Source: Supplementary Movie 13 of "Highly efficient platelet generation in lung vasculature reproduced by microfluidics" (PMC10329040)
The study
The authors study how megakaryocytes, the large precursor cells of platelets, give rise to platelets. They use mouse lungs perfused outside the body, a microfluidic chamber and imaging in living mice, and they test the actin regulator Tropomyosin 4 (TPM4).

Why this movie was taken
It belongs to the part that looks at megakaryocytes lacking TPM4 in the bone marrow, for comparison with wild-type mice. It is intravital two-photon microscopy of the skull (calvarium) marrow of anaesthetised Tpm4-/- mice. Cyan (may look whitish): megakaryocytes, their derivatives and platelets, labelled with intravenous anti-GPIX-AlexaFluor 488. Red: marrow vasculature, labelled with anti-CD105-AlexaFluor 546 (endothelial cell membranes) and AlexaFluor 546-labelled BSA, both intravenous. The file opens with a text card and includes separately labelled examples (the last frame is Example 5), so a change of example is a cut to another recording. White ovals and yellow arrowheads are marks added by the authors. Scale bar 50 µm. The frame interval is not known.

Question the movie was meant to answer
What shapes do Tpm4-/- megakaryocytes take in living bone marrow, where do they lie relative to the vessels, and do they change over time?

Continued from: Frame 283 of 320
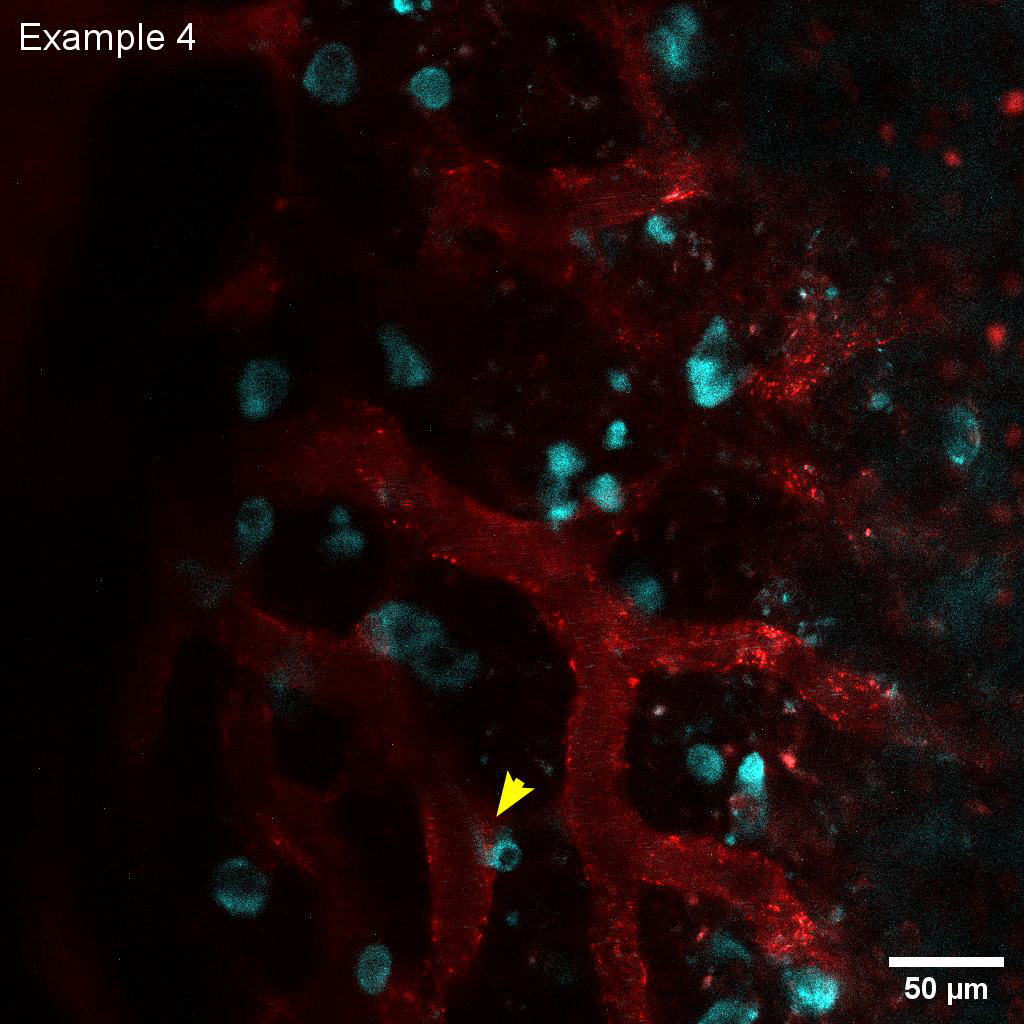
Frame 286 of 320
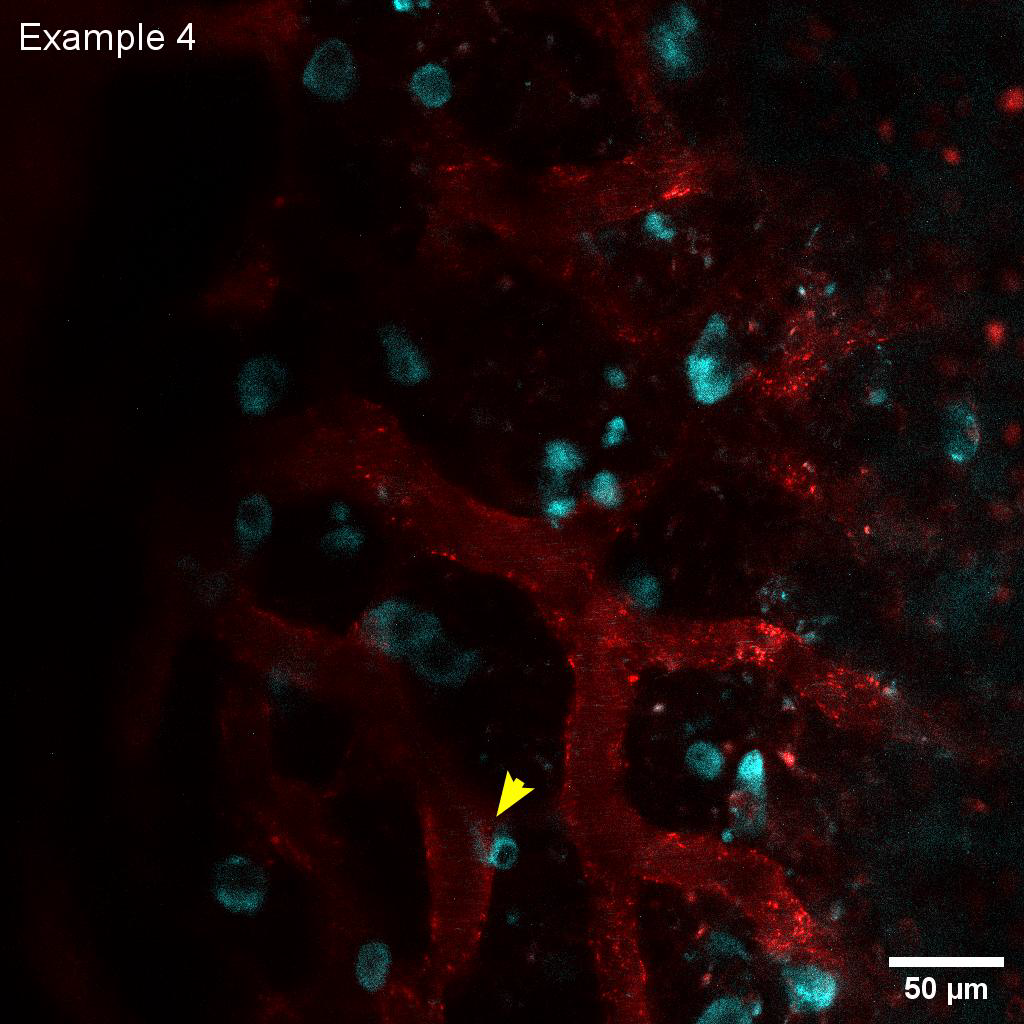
The marked Tpm4-/- megakaryocyte stays at the vessel edge with its GPIX rim, dark centre and luminal root, and it neither draws out a second process nor pulls the root back. Beyond the root, a very faint strand remains traceable to roughly 35 µm along the vessel, so the process has thinned or sunk out of plane rather than clearly vanished. The body remains about 13-15 µm across and so keeps its nucleus and much of its cytoplasm. A persisting root with a faint continuation argues against full retraction into the cell, but whether the outer part has broken into the blood cannot be told: the whole plane is still dimming and no free fragment appears downstream.

Neighbouring cells, including the small bodies clustered against the main sinusoid, also keep their shapes; the field shifts slightly as a whole, so this is tissue motion rather than migration. Streaks in the lumen still fit blood flow, so flow past a megakaryocyte touching the wall is evidently not enough by itself to start a new extension over this short interval.

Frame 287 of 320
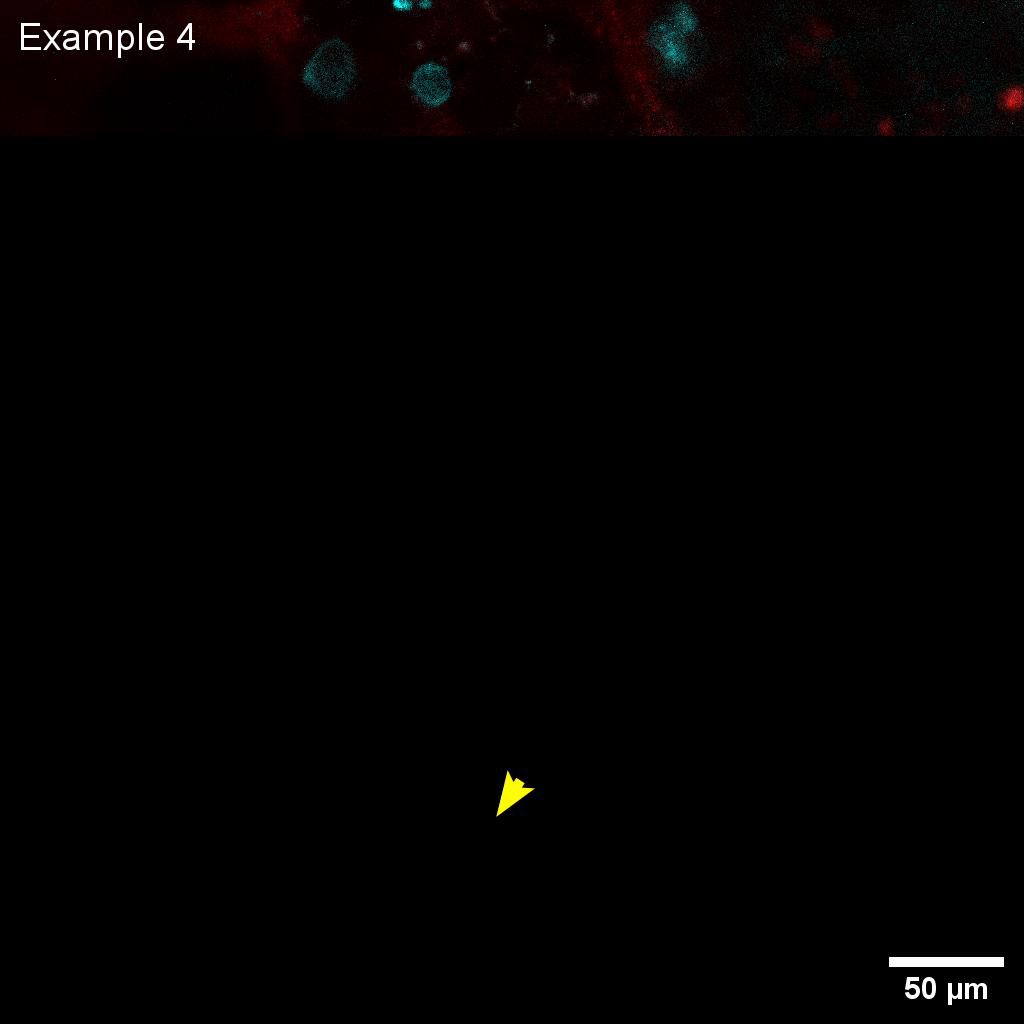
The Tpm4-/- megakaryocyte that extended the process cannot be followed here, because the scan stopped after recording only the first strip of tissue; the blank marrow below is missing data, not loss of cells or vessels. In the strip that was recorded, the two rounded megakaryocytes and the more irregular one near a vessel keep their places and shapes, so nothing suggests that the tissue was disturbed or that cells were released at this moment.

The last usable view of the marked cell therefore stands as its end state: a GPIX-rimmed body still at the sinusoid edge with a luminal root and a very faint strand beyond it. Whether the process, at least 60 µm long at its greatest, lost its end to the blood or thinned and left the plane stays unresolved, as does whether it would later regrow, since recording ended before either could be seen.

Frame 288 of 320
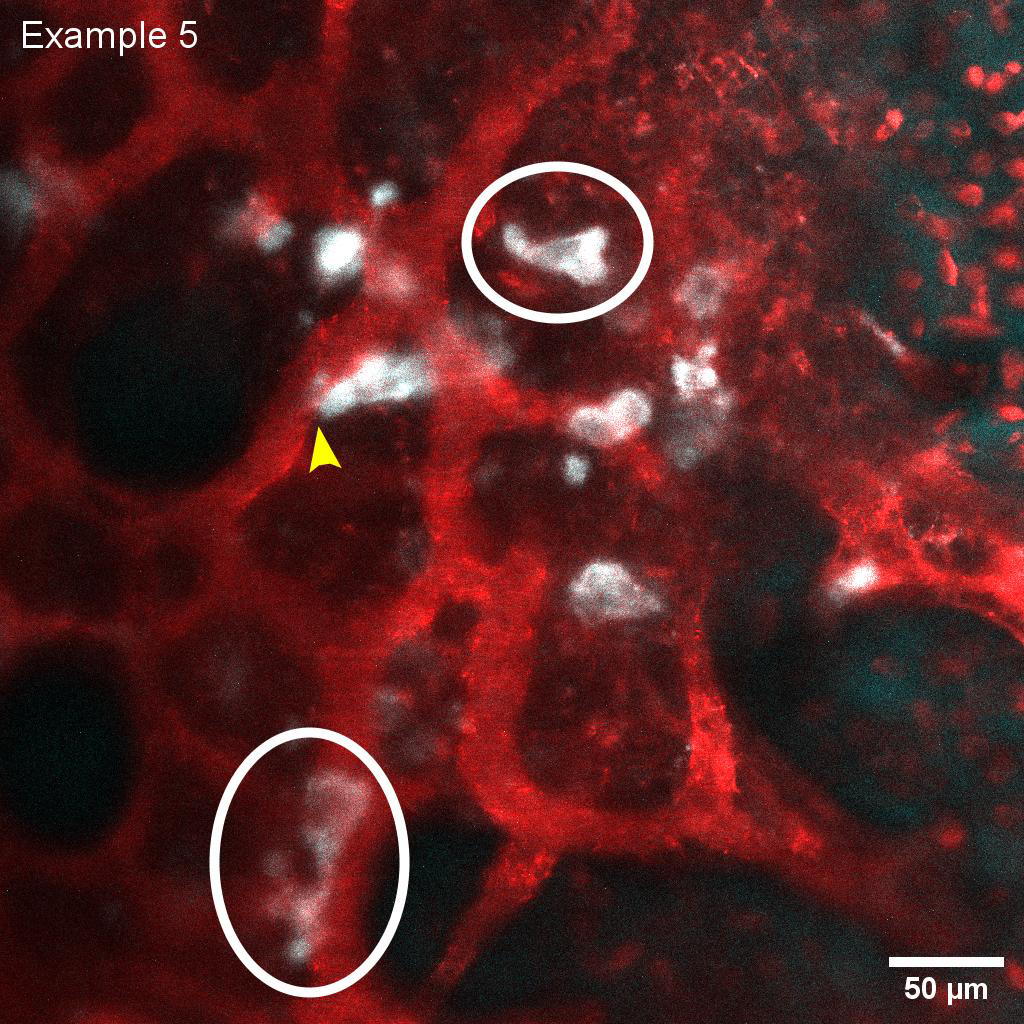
This is a cut to a further Tpm4-/- recording, in which many megakaryocytes are elongated or lobed rather than the rounded form that dominated earlier examples. The arrowhead-marked cell, about 50 µm long and 20 µm across, tapers to a point inside or against a sinusoid, while its broad end reaches the vessel junction. It could be starting a thick intravascular protrusion or lying flattened along the wall; one plane cannot separate these.

The upper circled cell, about 45 µm long, sends a narrow arm and two blunt corners into the marrow space with no clear lumen contact, so its cortex is probably being reshaped away from the blood. The lower circled material forms a ragged, fainter mass about 80 µm long with small clumps along a vessel. It may be a cell fragmenting, or a cell grazed by the optical plane.

None of the marked shapes is a thin, beaded proplatelet, and whether they move is not yet known.

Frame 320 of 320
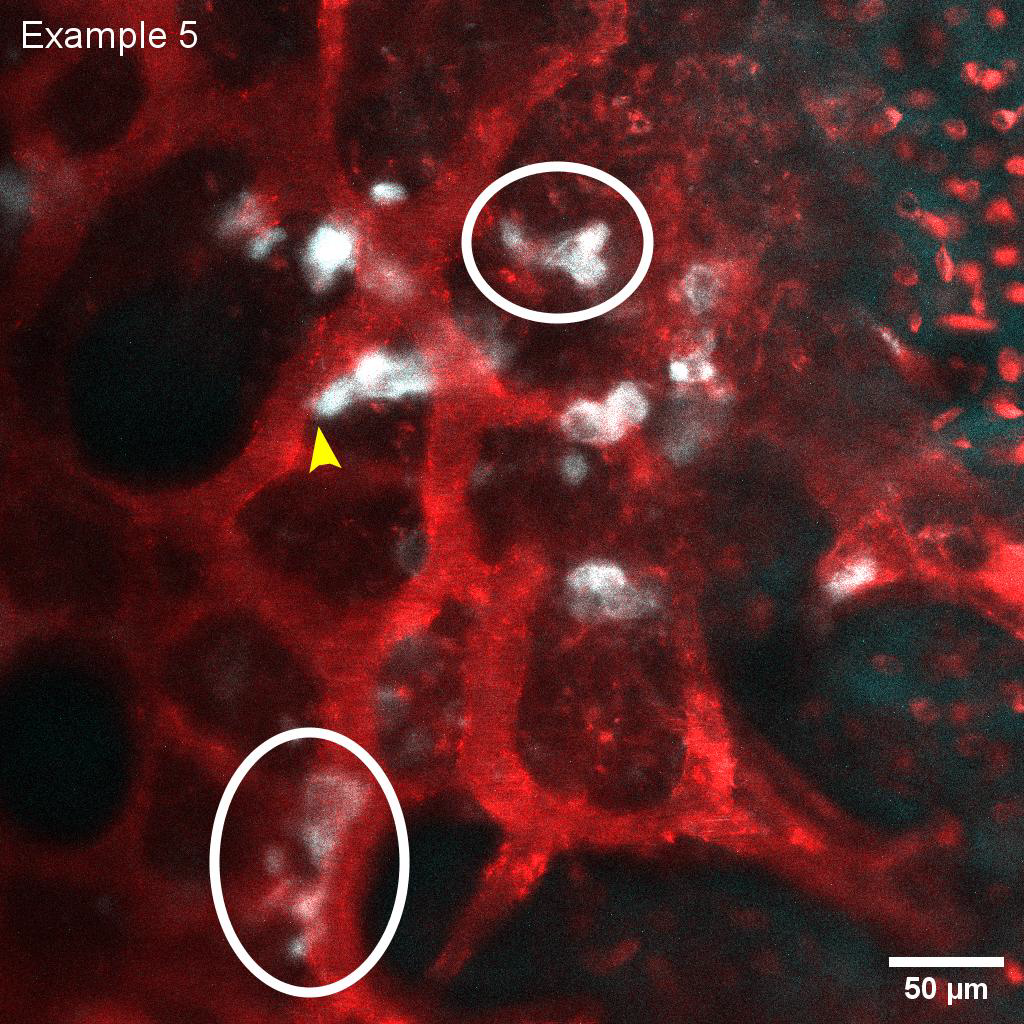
The misshapen Tpm4-/- megakaryocytes remain in place and remodel only slightly, so their irregular forms are persistent states here rather than steps in a fast extension. The arrowhead-marked cell keeps its roughly 50 µm length and its tip does not advance, but a shallow waist now sets the tapered end off from the body. That could be early cortical constriction, yet no piece separates.

The upper circled cell's narrow arm and its connection to the body fade while the two blunt corners become more distinct; the arm may be thinning or tilting out of plane. The lower ragged mass keeps its clumps along the vessel, which argues against rapid fragmentation into the blood. Nearby, a small multilobed body loses its upper lobes from view.

A slight depth shift probably contributes, since sinusoid outlines and bone lacunae change together. No thin proplatelet grows in this example, so the visible extension in Example 4 was not typical of every cell, although slower release could be missed.

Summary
Megakaryocytes sit against marrow sinusoids and can push membrane-rich processes through the endothelium, where blood flow, and at least in culture microtubule sliding, lengthen and break them. In these Tpm4-/- mice, most cells stayed rounded, perivascular and nearly static. In Example 1 (frames 37-212), one GPIX-positive body slid nearly 20 µm along the wall and vanished within a few frames (43-47). Two marked cells overlapping the vessel held their places but lost GPIX signal in this plane, the branch cell most of it (about 85%), the other roughly 40%, with no release seen. In Example 2 (213-223), a strand advanced tip-first along the vessel, growing from about 100 µm to nearly 300 µm before its tip left the field; a faint shaft remained behind it, so it was probably still tethered, most likely to or beyond the junction cell. In Example 3 (224-253), a lobed marrow cell kept its form without visible release. In Example 4 (254-287), a blunt lobe lengthened along the sinusoid from 16 µm to at least 60 µm, then faded to a short root and a faint strand as the whole plane dimmed; release was not seen. In Example 5 (288-320), elongated and lobed cells persisted with slight remodelling. The frame interval is unknown, so no rates can be given.

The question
Partly answered. Tpm4-/- megakaryocytes range from rounded (frames 37-212), through lobed or branched (224-253, 288-320), to cells bearing long intravascular processes (213-223, 254-286). Most lie against sinusoids, some lie in the marrow space, and a few overlap the lumen, although single planes often cannot separate inside from above or below. Most change little; the clear changes are the advance of the process in Example 2 and the extension of the process in Example 4. TPM4 is therefore not strictly required for vessel contact or long processes. The companion wild-type movie (Supplementary Movie 14) likewise shows mostly rounded perivascular cells with a few irregular ones, so nothing here is obviously unique to the mutant. Whether irregular shapes are commoner without TPM4 cannot be judged, because the examples in both movies were selected.

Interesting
First, the Example 4 cell kept its body and dark centre, probably the nucleus, while its process extended and then faded (frames 254-286), and the Example 2 process lengthened about threefold, apparently without detaching. A megakaryocyte may pay out platelet-forming material in instalments rather than being used up at once. Confidence is low to moderate, since no fragment was seen to leave; longer volumetric imaging with a nuclear label would test it.

Second, small GPIX-positive bodies cluster outside vessels and regroup (Example 1, frames 37-212), with one possible entry into a sinusoid in the last frame only. They could be platelets or fragments shed into the marrow, as reported when the actin regulator WASP is defective (PMC8431150), or slices of larger cells. Similar clusters appear in the wild-type movie, so they need not reflect loss of TPM4. Confidence is low; electron microscopy or cleared-marrow volumes, compared with wild type, would separate these.

Third, one body about 23 µm long slid along the wall and vanished without a visible tether while neighbours overlapping the vessel stayed (frames 43-47). Whole small megakaryocytes or large fragments may detach in one step, depending on adhesion. Confidence is low to moderate; fast volumetric imaging, nuclear labelling and sampling of downstream blood would test it.

